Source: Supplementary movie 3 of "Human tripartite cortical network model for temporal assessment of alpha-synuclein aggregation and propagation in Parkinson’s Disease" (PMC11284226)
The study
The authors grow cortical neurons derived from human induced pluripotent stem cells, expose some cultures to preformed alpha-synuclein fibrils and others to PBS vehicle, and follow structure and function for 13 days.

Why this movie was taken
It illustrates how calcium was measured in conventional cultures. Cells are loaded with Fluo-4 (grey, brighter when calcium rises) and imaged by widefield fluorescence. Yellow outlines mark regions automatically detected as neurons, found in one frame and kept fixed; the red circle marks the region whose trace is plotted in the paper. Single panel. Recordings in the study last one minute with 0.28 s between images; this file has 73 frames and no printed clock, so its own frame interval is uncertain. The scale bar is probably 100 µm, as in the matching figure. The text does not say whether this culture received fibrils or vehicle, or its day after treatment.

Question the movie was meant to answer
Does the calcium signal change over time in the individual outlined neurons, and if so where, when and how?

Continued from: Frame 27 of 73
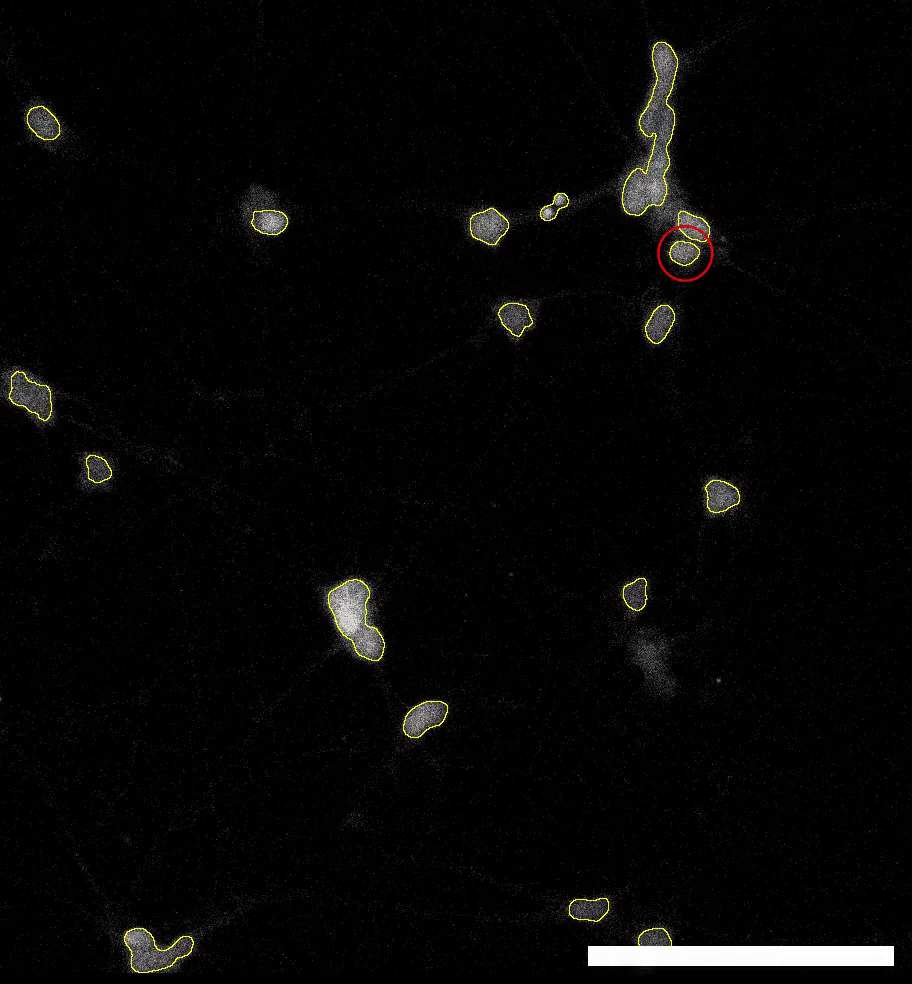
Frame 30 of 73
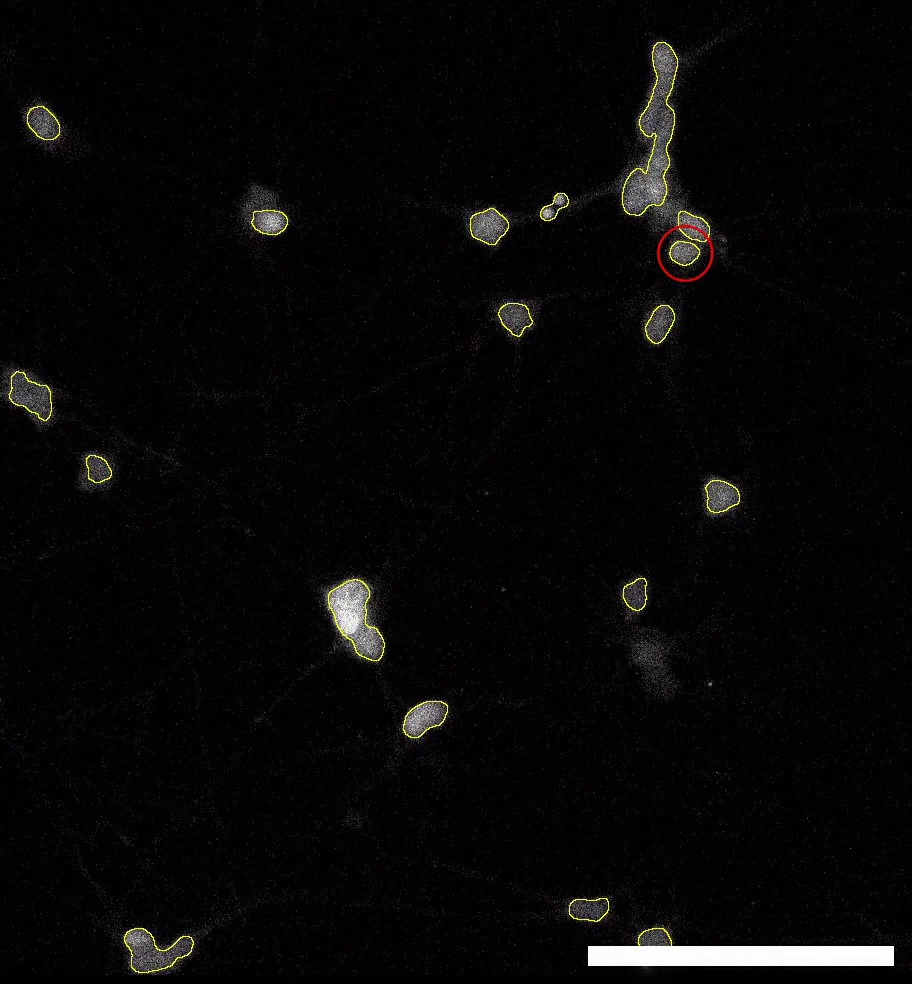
The upper soma of the touching pair takes in calcium again before it has cleared the previous load. It brightens at frame 28, eases at 29, and brightens distinctly at 30, while the lower soma stays flat. Renewed spiking probably adds calcium faster than pumps and exchangers remove it, so successive transients sum. Release from the endoplasmic reticulum could also contribute.

The zone near the lower soma is the brightest, but it was so from the start, and the whole upper soma rises together by a similar amount. The zone is therefore probably the nucleus or a thicker part of one cell, not a local entry site. In hippocampal neurons, calcium passes freely between cytosol and nucleus (PMC1950097), which would make the two rise together.

The circled neuron stays near rest, so this rise has no partner there. The oval neuron beside the pair brightens modestly over 28 to 30, but more slowly and without the upper soma's dip at 29. Largely independent firing still fits best, and no network-wide burst appears.

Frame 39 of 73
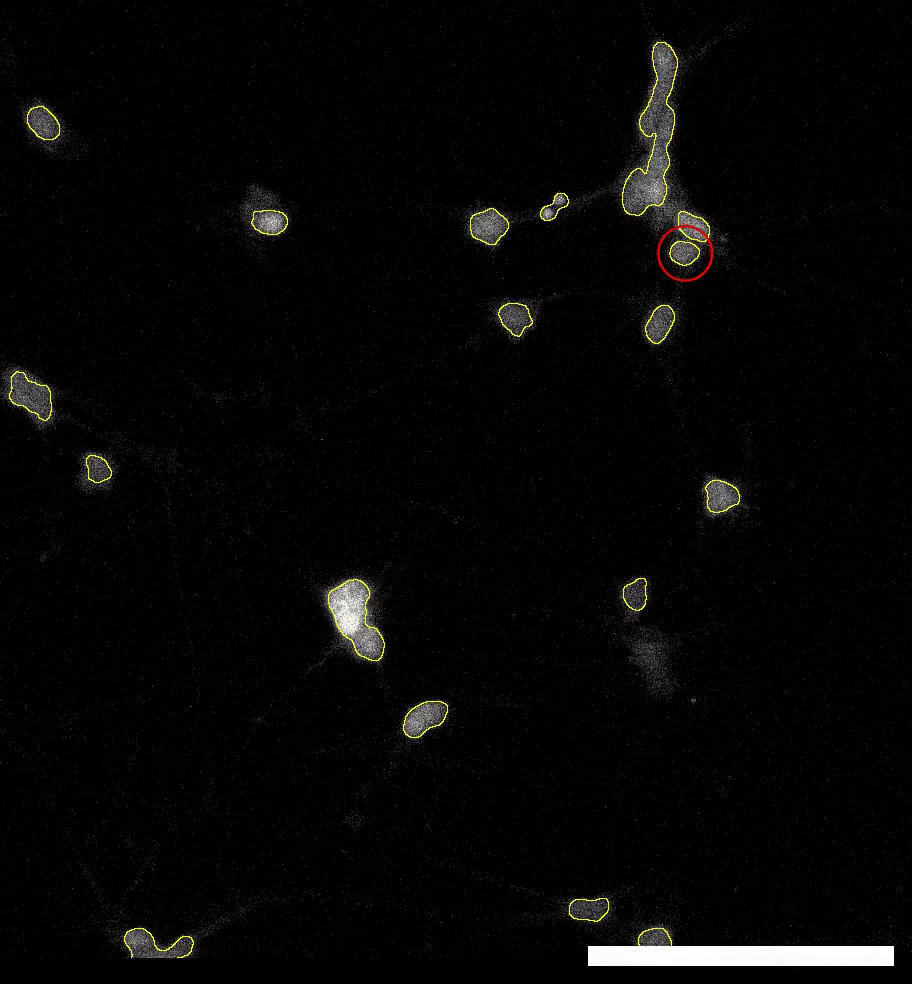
The circled neuron and the upper soma of the touching pair take in calcium out of step. The circled neuron fires again, its fifth apparent transient: its soma is bright at frame 33, weaker at 35 and near rest from about 37. The upper soma dips at 33, then climbs to its strongest level so far at 36, and eases by 39 without returning to its starting level. Its renewed rise thus comes as the circled neuron is clearing calcium, further favouring independent firing, although delayed input cannot be excluded.

The outlined cell touching the circled neuron does not share its jump at 33. It gains a little at 34 and now sits about half above its low point at frame 8, having never cleared its repeated small rises fully. The contrast suggests different calcium handling: the circled neuron recovers between brief bursts, whereas the upper soma, and more weakly the touching cell, hold a raised load with added peaks. Frequent spiking, slow removal or store release could sustain it; so could poor health, which Fluo-4 alone cannot identify. The lower soma does not follow, so calcium is probably not passing freely between the two touching cells.

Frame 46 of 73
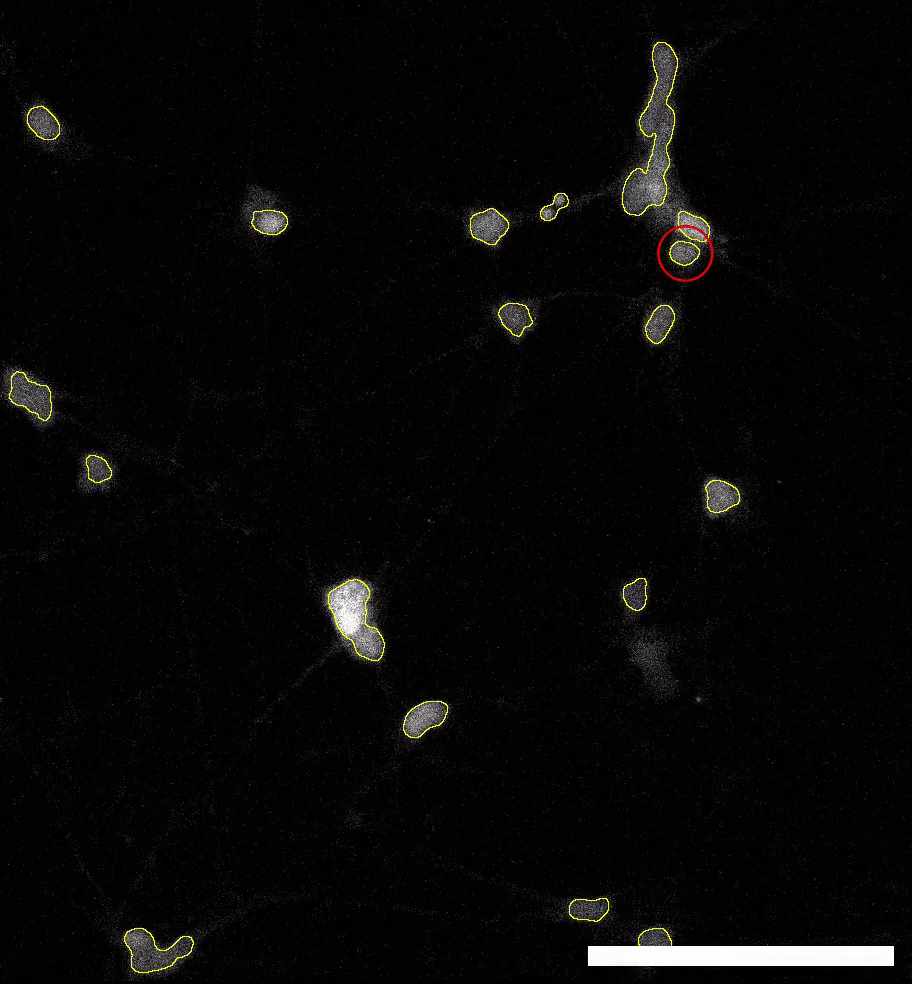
The circled neuron fires again, its sixth apparent transient, while two other neurons hold raised calcium. The circled soma is near rest at frames 40 and 41, clearly bright at 42 and 43, then falls through 44 and 45 to near rest at 46. The outlined cell touching it steps up over the same frames, 40 to 42, but then stays high instead of clearing. The oval cell below changes little, so this is not a lamp change. The touching cell's maintained level suggests continuing calcium entry or slow removal, whereas the circled burst is cleared by pumps and exchangers as before.

The upper soma of the touching pair never returns to its starting level. It varies only modestly around the level reached by 36, about twice where it began, and the lower soma does not follow. Calcium entry or store release must keep offsetting removal, most simply through repeated spiking.

The circled neuron's recovery during both plateaus favours separate control of calcium in these cells, and still no network-wide burst appears.

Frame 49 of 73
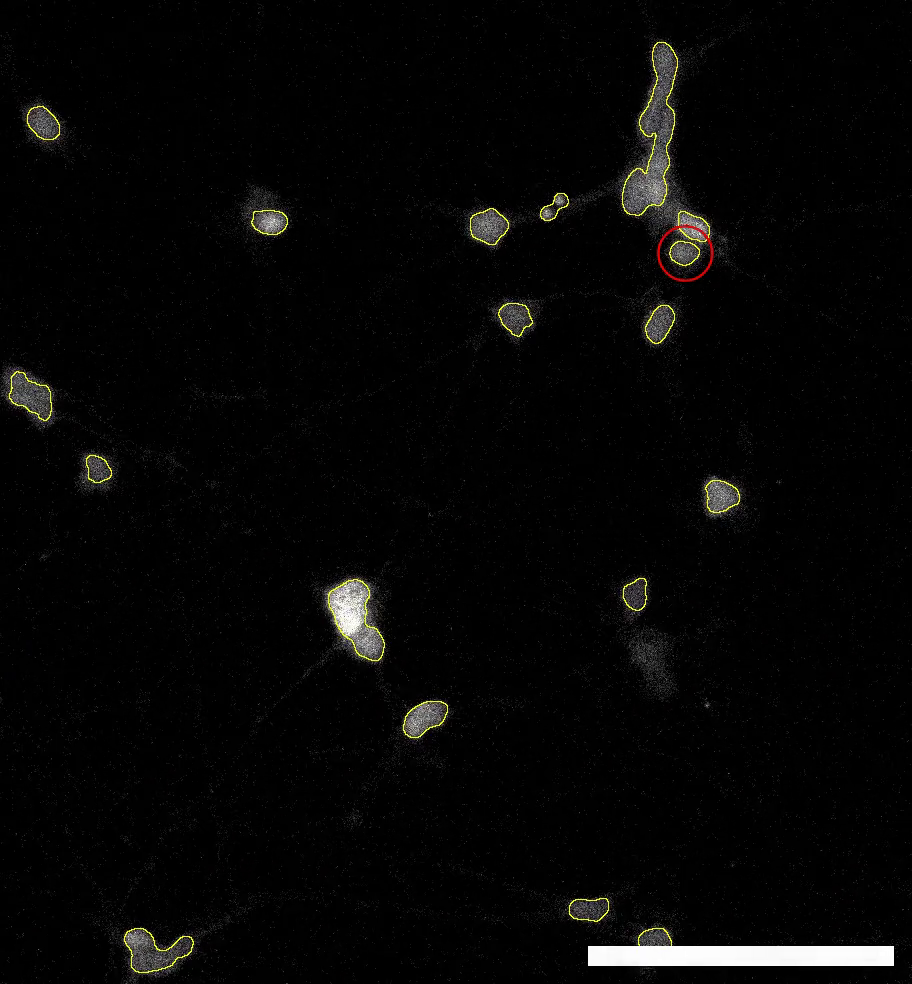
The upper soma of the touching pair holds its high calcium load without a measurable gain or loss, so calcium entry or store release still matches removal. Repeated spiking remains a simple cause, but without separate peaks here, slow clearance or a failing cell fits as well. Part of the soma is close to the display's white limit, which could hide further peaks. The neurite leaving the pair does not change with the soma.

The outlined cell touching the circled neuron reaches its own highest level at 47 and 48, nearly double its low point at frame 8, then drops a little at 49. Removal may be starting to outpace entry there. The circled neuron stays near rest throughout, as in earlier gaps between its bursts.

One isolated triangular soma has meanwhile gained signal slowly and without steps, and is now about two thirds above its starting level. Its outline and blur have not changed, so a slow calcium rise is more likely than a focus shift, though continued dye de-esterification could also raise it. The loads thus continue without a common time course, which favours causes within each cell over network drive.

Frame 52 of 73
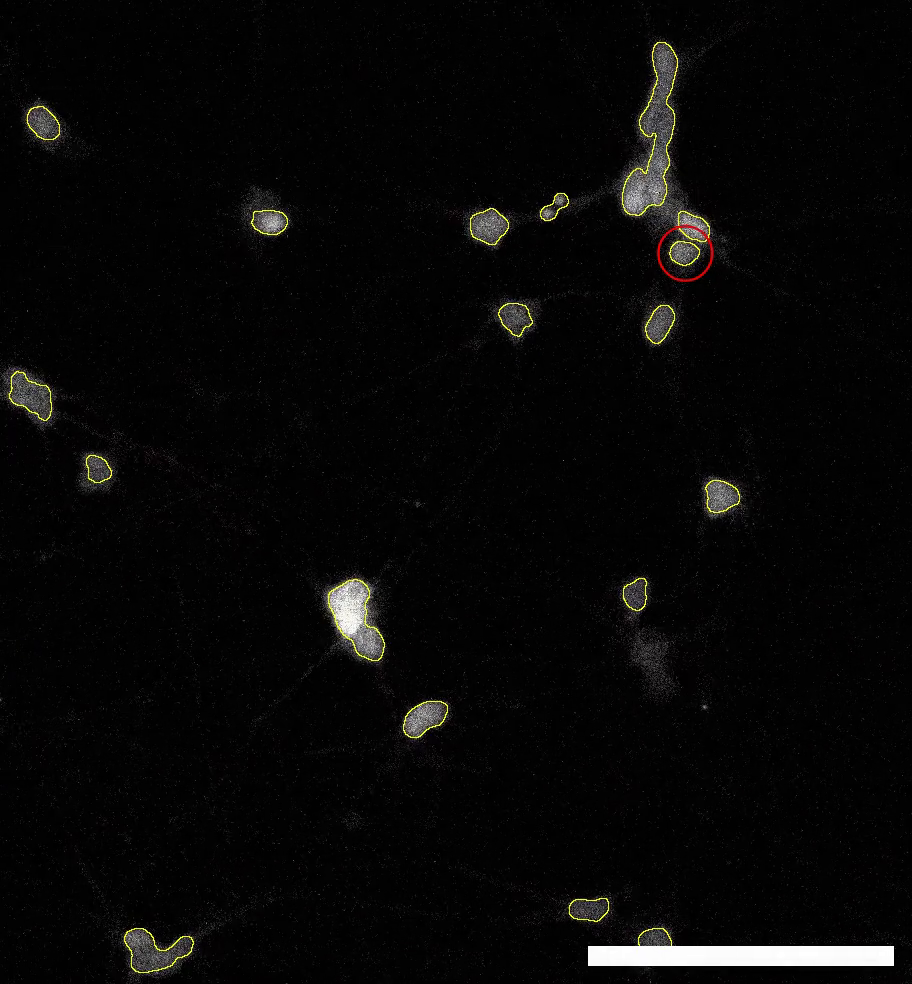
The circled neuron fires again, its seventh apparent transient. Calcium jumps at frame 50, is partly cleared at 51, and is close to rest at 52, while the outlined cell touching it and the oval cell below stay nearly level. The same quick rise and slower fall suggests another brief burst followed by pumping and exchange. The last three gaps between onsets, eight or nine frames, are longer than the earlier three to six. Firing may have slowed, but so few events could differ by chance.

The leftmost lobe at the cluster's lower end starts a clear calcium rise: it brightens by about 40% in the single step to frame 52, after a smaller gain at 49 and 50. The neighbouring lobe under the same outline stays level, so neither the lamp nor a focus shift of the whole cluster explains it. This is probably one cell of the cluster firing, two frames after the circled neuron.

The upper soma of the touching pair keeps its high load without a matching peak, although signal near the display limit could hide a small one. The lower soma still does not follow.

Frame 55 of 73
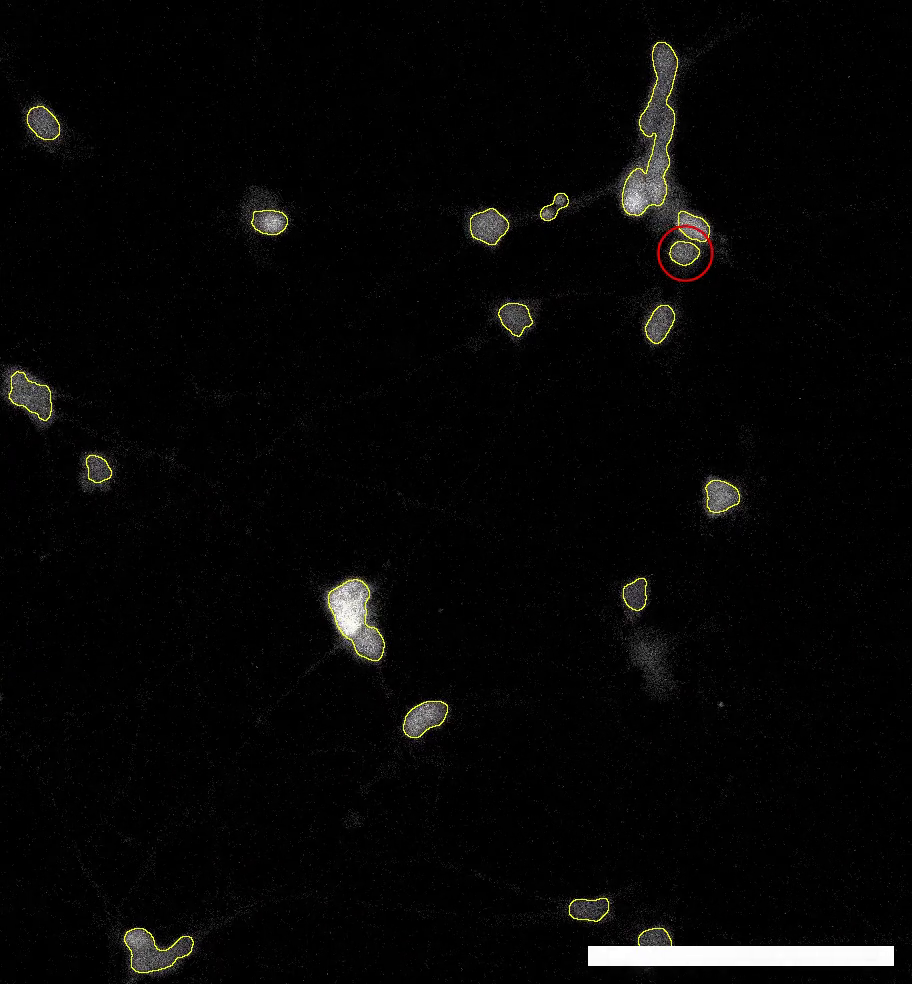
The circled neuron stays near its resting calcium level after clearing its seventh transient, with no new burst through frame 55. Quiet gaps at least this long have separated its earlier bursts, so these frames do not show that it has stopped firing. The outlined cell touching it stays raised, drifting down only slightly.

The cluster's leftmost lower lobe keeps the calcium it gained at 52 and adds more at 55, while the lobe beside it does not change. The transient there is therefore sustained over several frames, unlike the circled neuron's brief ones. Continued spiking, slower removal or store release could each hold it up. The outline covers the whole cluster, so its averaged trace would dilute this event.

The upper soma of the touching pair keeps its high load with no change beyond flicker, and part of it is near the display limit. The lower soma still does not follow.

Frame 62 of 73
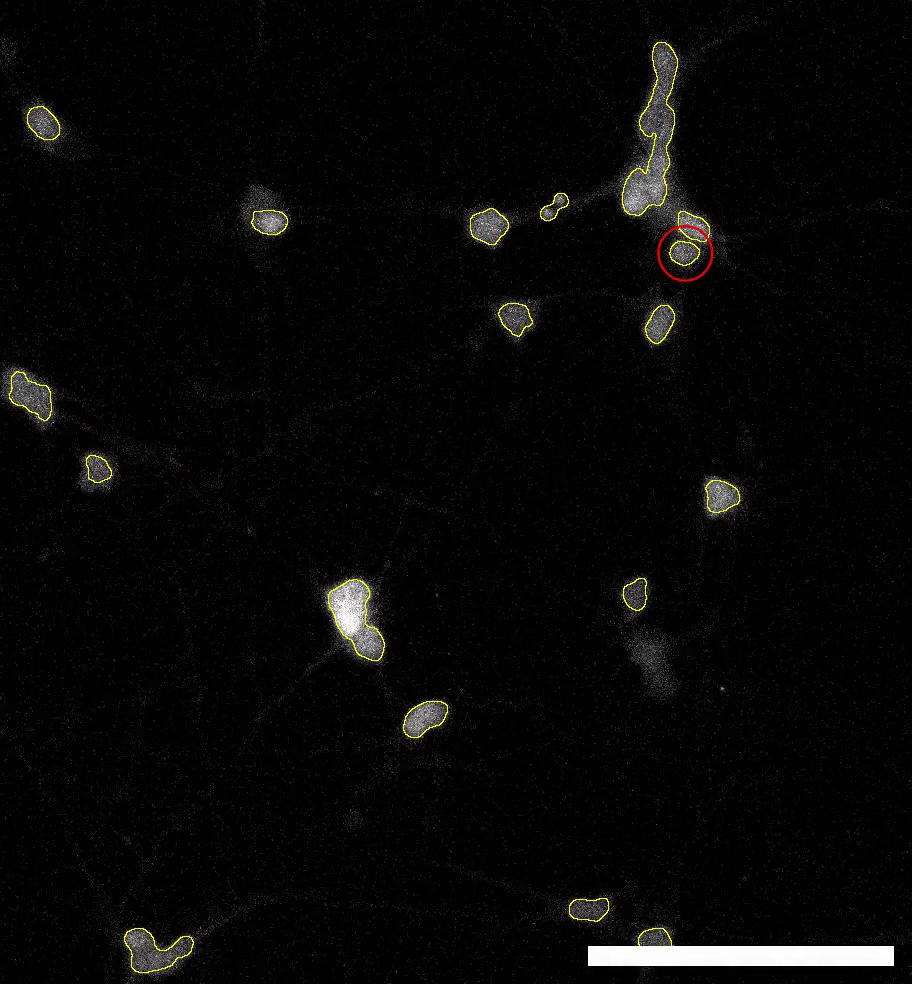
The circled neuron fires again, its eighth apparent transient. Its soma is near rest at frame 57, jumps at 58, then fades through 59 and 60 to close to rest at 61 and 62. The gap of eight frames since the last onset matches its recent longer intervals. The outlined cell touching it does not share this jump; it goes on clearing its long raised load until 61, then turns upward at 62.

The cluster's leftmost lower lobe stays at its peak through about 59 and loses signal at 61 and 62, while the neighbouring lobe holds its level. It brightened in one step and is clearing after about nine frames, so this was a sustained calcium transient in probably one cell of the cluster, longer than any in the circled neuron. The outline covers the whole cluster, so its averaged trace dilutes this change.

The upper soma of the touching pair keeps its high load, and the lower soma still does not follow.

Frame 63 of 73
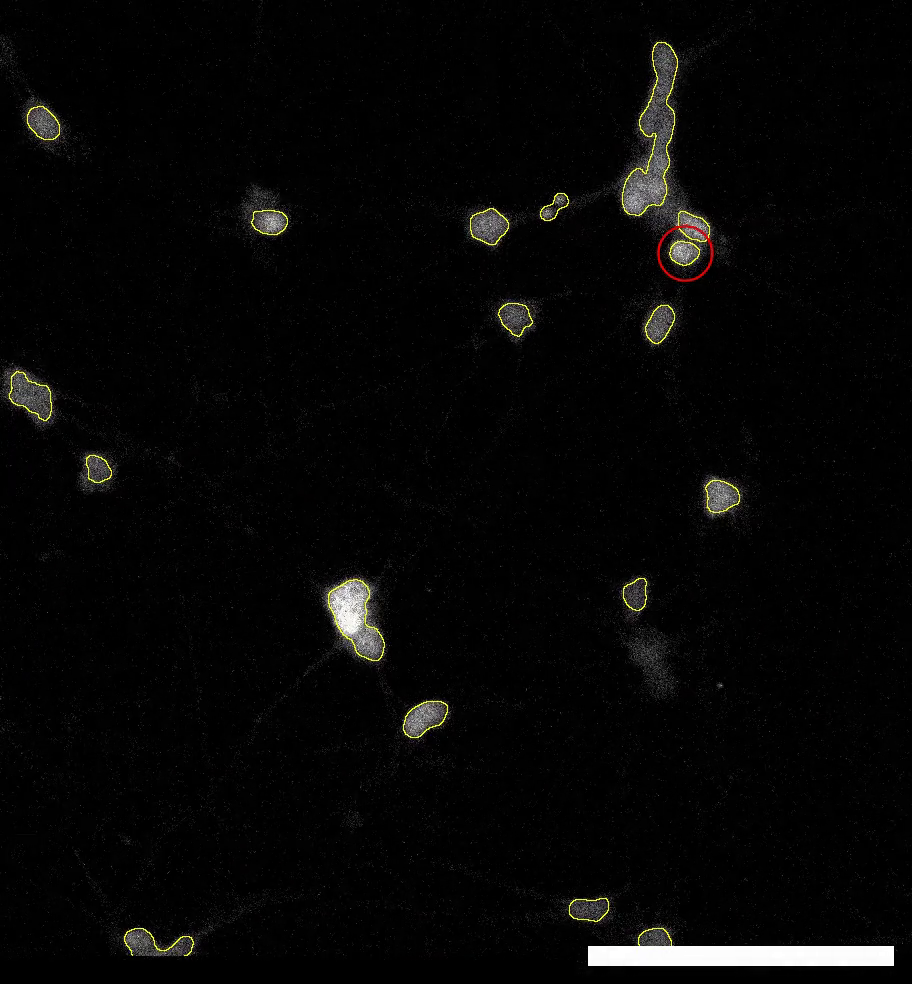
The circled neuron fires again, its ninth apparent transient. Its soma goes from near rest to clearly bright within one frame, while the oval cell below it dims slightly. Several neurites and the background also dim, so a lamp change cannot explain the rise; a new brief burst opening calcium channels probably does. It comes only five frames after the last onset, which weakens the earlier suggestion that firing had slowed and fits irregular bursting better.

The outlined cell touching it continues the smaller rise it began one frame earlier. The two cells may share some input this time, but the touching cell started first and is rising more gently, so this could equally be chance overlap.

The upper soma of the touching pair holds its load without a gain, and the lower soma does not follow. The cluster's leftmost lower lobe dims a little further as its calcium is cleared.

